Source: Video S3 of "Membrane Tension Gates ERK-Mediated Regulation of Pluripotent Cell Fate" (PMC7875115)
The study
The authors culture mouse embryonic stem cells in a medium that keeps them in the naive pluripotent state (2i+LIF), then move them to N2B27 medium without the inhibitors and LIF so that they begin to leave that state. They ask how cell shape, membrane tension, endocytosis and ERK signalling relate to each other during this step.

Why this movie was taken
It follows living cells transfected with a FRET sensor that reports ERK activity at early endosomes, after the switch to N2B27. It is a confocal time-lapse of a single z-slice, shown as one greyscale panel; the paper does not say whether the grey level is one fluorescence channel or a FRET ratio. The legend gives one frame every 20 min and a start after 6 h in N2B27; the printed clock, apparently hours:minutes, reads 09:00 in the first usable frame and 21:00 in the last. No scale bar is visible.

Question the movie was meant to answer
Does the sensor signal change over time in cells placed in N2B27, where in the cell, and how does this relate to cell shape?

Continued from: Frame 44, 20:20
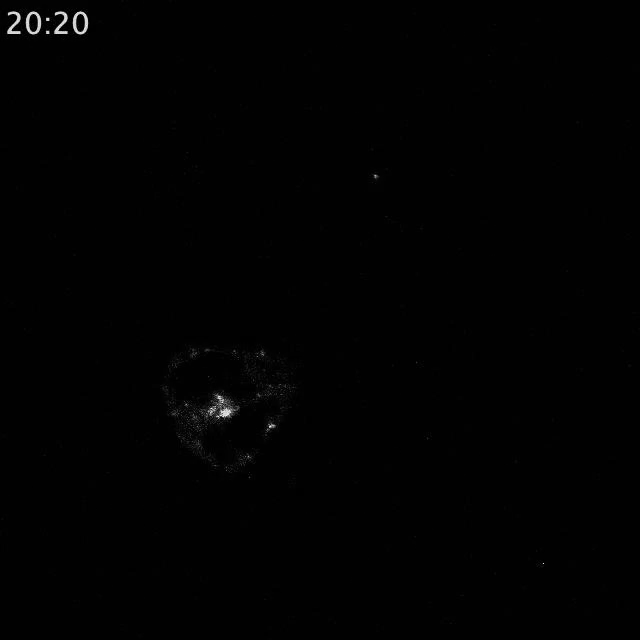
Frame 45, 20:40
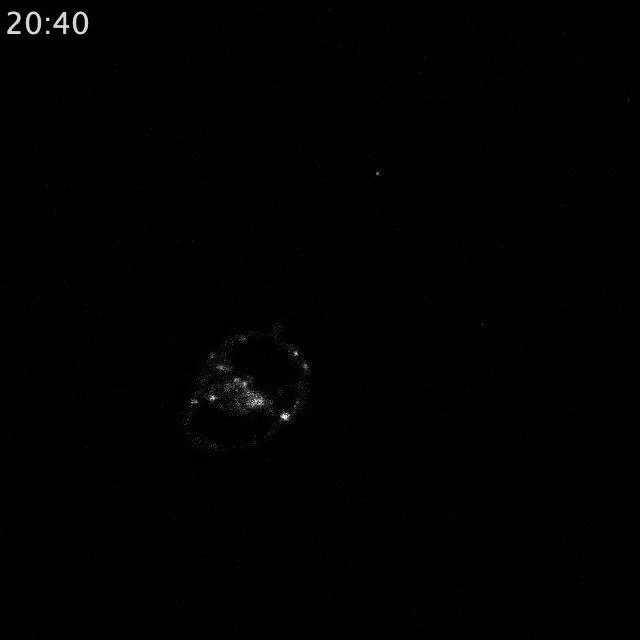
The cell redistributes its concentrated sensor again. The tight central cluster of 20:20 has loosened into a broader, dimmer haze with a few brighter spots, while the rim now carries about half a dozen compact spots. The brightest sits where the cytoplasmic strip meets the surface. Early endosomes near sites of uptake, with others deeper in the cytoplasm, would fit this pattern better than one large aggregate. The convergence toward a centrosome I suggested at 20:20 was therefore not sustained, although a turn of the cell could also explain the change. Because the peak dimmed as the rim gained spots, a rise in total endosomal ERK activity remains unproven.

The strip now spans the cell almost completely, separating two large sensor-free areas. This further favours two nuclei or two adhering cells over one indented nucleus.

The cell has also rounded into a smooth oval with one small bleb-like bump, so its shape change remains reversible. It shifts by about a fifth of its length while a speck outside barely moves, making stage drift an unlikely cause.

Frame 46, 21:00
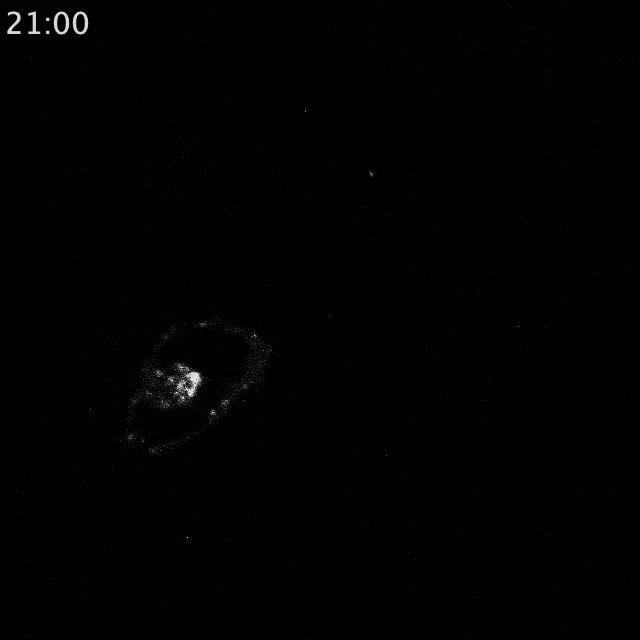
The cell gathers its sensor into the brightest cluster of the movie, a crescent at the tip of the cytoplasmic wedge with smaller bodies behind it, while most rim spots fade. Early endosomes carrying active ERK could be converging beside the nucleus. The concentrated signal gains about 40% over 20:40 and the whole slice about 15%, while the diffuse cytoplasm hardly changes. A rise in endosomal ERK activity therefore fits better than before, but packing, focus, sensor level or lysosomal accumulation could also contribute.

The wedge stops short of the far rim, leaving one continuous sensor-free area around its tip. My 20:40 preference for two nuclei or two cells was therefore too strong; a single indented nucleus fits again, and the cell showed a similar indented dark area with a cluster in its hollow at 06:20.

The cell also elongates, tapers at one end and shifts by about a third of its length, while an outside speck barely moves. Overall, concentrated sensor is present while the cell is compact at 06:20–07:20, is lost before a long round, dim phase, and returns at 18:00 after remodelling begins by 16:20. Only the return follows a shape change, so the movie does not show that endosomal ERK signalling needs one, and one cell cannot establish cause.

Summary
Naive mouse embryonic stem cells are held partly by MEK inhibition. N2B27 lifts this block, so FGF receptors can activate ERK, including from early endosomes after receptor uptake. In other cells, high membrane tension hinders that uptake.

Here the one clearly followed cell (possibly two in contact) starts compact and already carries a bright sensor cluster beside its nucleus (06:20–07:20). The cluster disappears by 07:40, and the cytoplasm dims to about a quarter of the total signal by 09:00. From 11:20 to 16:00 the cell is round, faint and evenly filled, without a visible nucleus. That would fit a strongly delayed mitosis or a slice through a broad base. By 16:20 it is irregular, two sensor-free areas appear at 16:40, and it puts out bleb-like lobes through about 17:40. Concentrated sensor returns at 18:00, forms about six bodies by 18:20, and peaks at 21:00–21:20 at the tip of a cytoplasmic wedge, consistent with early endosomes carrying active ERK. By 21:40 the slice's signal has fallen by over 40%; it is lower still at 22:20, with bright bodies remaining. The later smooth outline and continued remodelling argue against death, but do not exclude it.

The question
The movie answers partly. The signal changes: bright beside the nucleus, then diffuse and faint, then punctate beside the nucleus and at the rim, then partly declining. Its relation to shape is mixed. The return follows the first irregular frame by 100 minutes, which fits shape change permitting endosomal ERK signalling, but the early cluster occurs in a compact cell, so concentrated signal does not require spreading.

Two other explanations fit the return. Population ERK phosphorylation falls within 4 h of 2i/LIF removal and pulses again at 14–18 h (PMC6073214). Endocytosis is also shut down in early mitosis, under raised membrane tension, and resumes in late anaphase (PMC3924242), if this was mitosis. The grey level may be a single channel, so sensor amount, packing or focus could mimic activity. No endosome marker, tension measurement or control accompanies the sensor here.

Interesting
1. The bodies gather in a hollow beside the dark area early (06:20–07:20) and late (19:20, 20:20, 21:00), and loosen between (20:00, 20:40). Endosomes may cycle to and from a centrosome there; lysosomes or sensor aggregates are possible. Confidence is low to moderate. Image Rab5, LAMP1 and a centrosome marker every few seconds, with and without nocodazole.

2. The nuclear gap is lost for more than four hours while the cell keeps nearly its full width, then two gaps appear (16:40). A delayed mitosis ending with two nuclei would explain this, but an indented dark area was present already at 06:00–07:00, so later lobes need not be new nuclei. Confidence is low. Use chromatin, nuclear-envelope and membrane labels in z-stacks.

3. The blebbing phase (clearest at 17:20–17:40) precedes the returning punctate signal. It could mark weakened membrane-cortex attachment or mitotic exit. In the LifeAct movie of the same study, blebs persist on a colony for over six hours, so this brief phase may differ from the usual one before spreading. Confidence is low. Image cortex, membrane and chromatin each minute, and test whether active ezrin or an artificial membrane-cortex linker blocks both blebs and puncta.

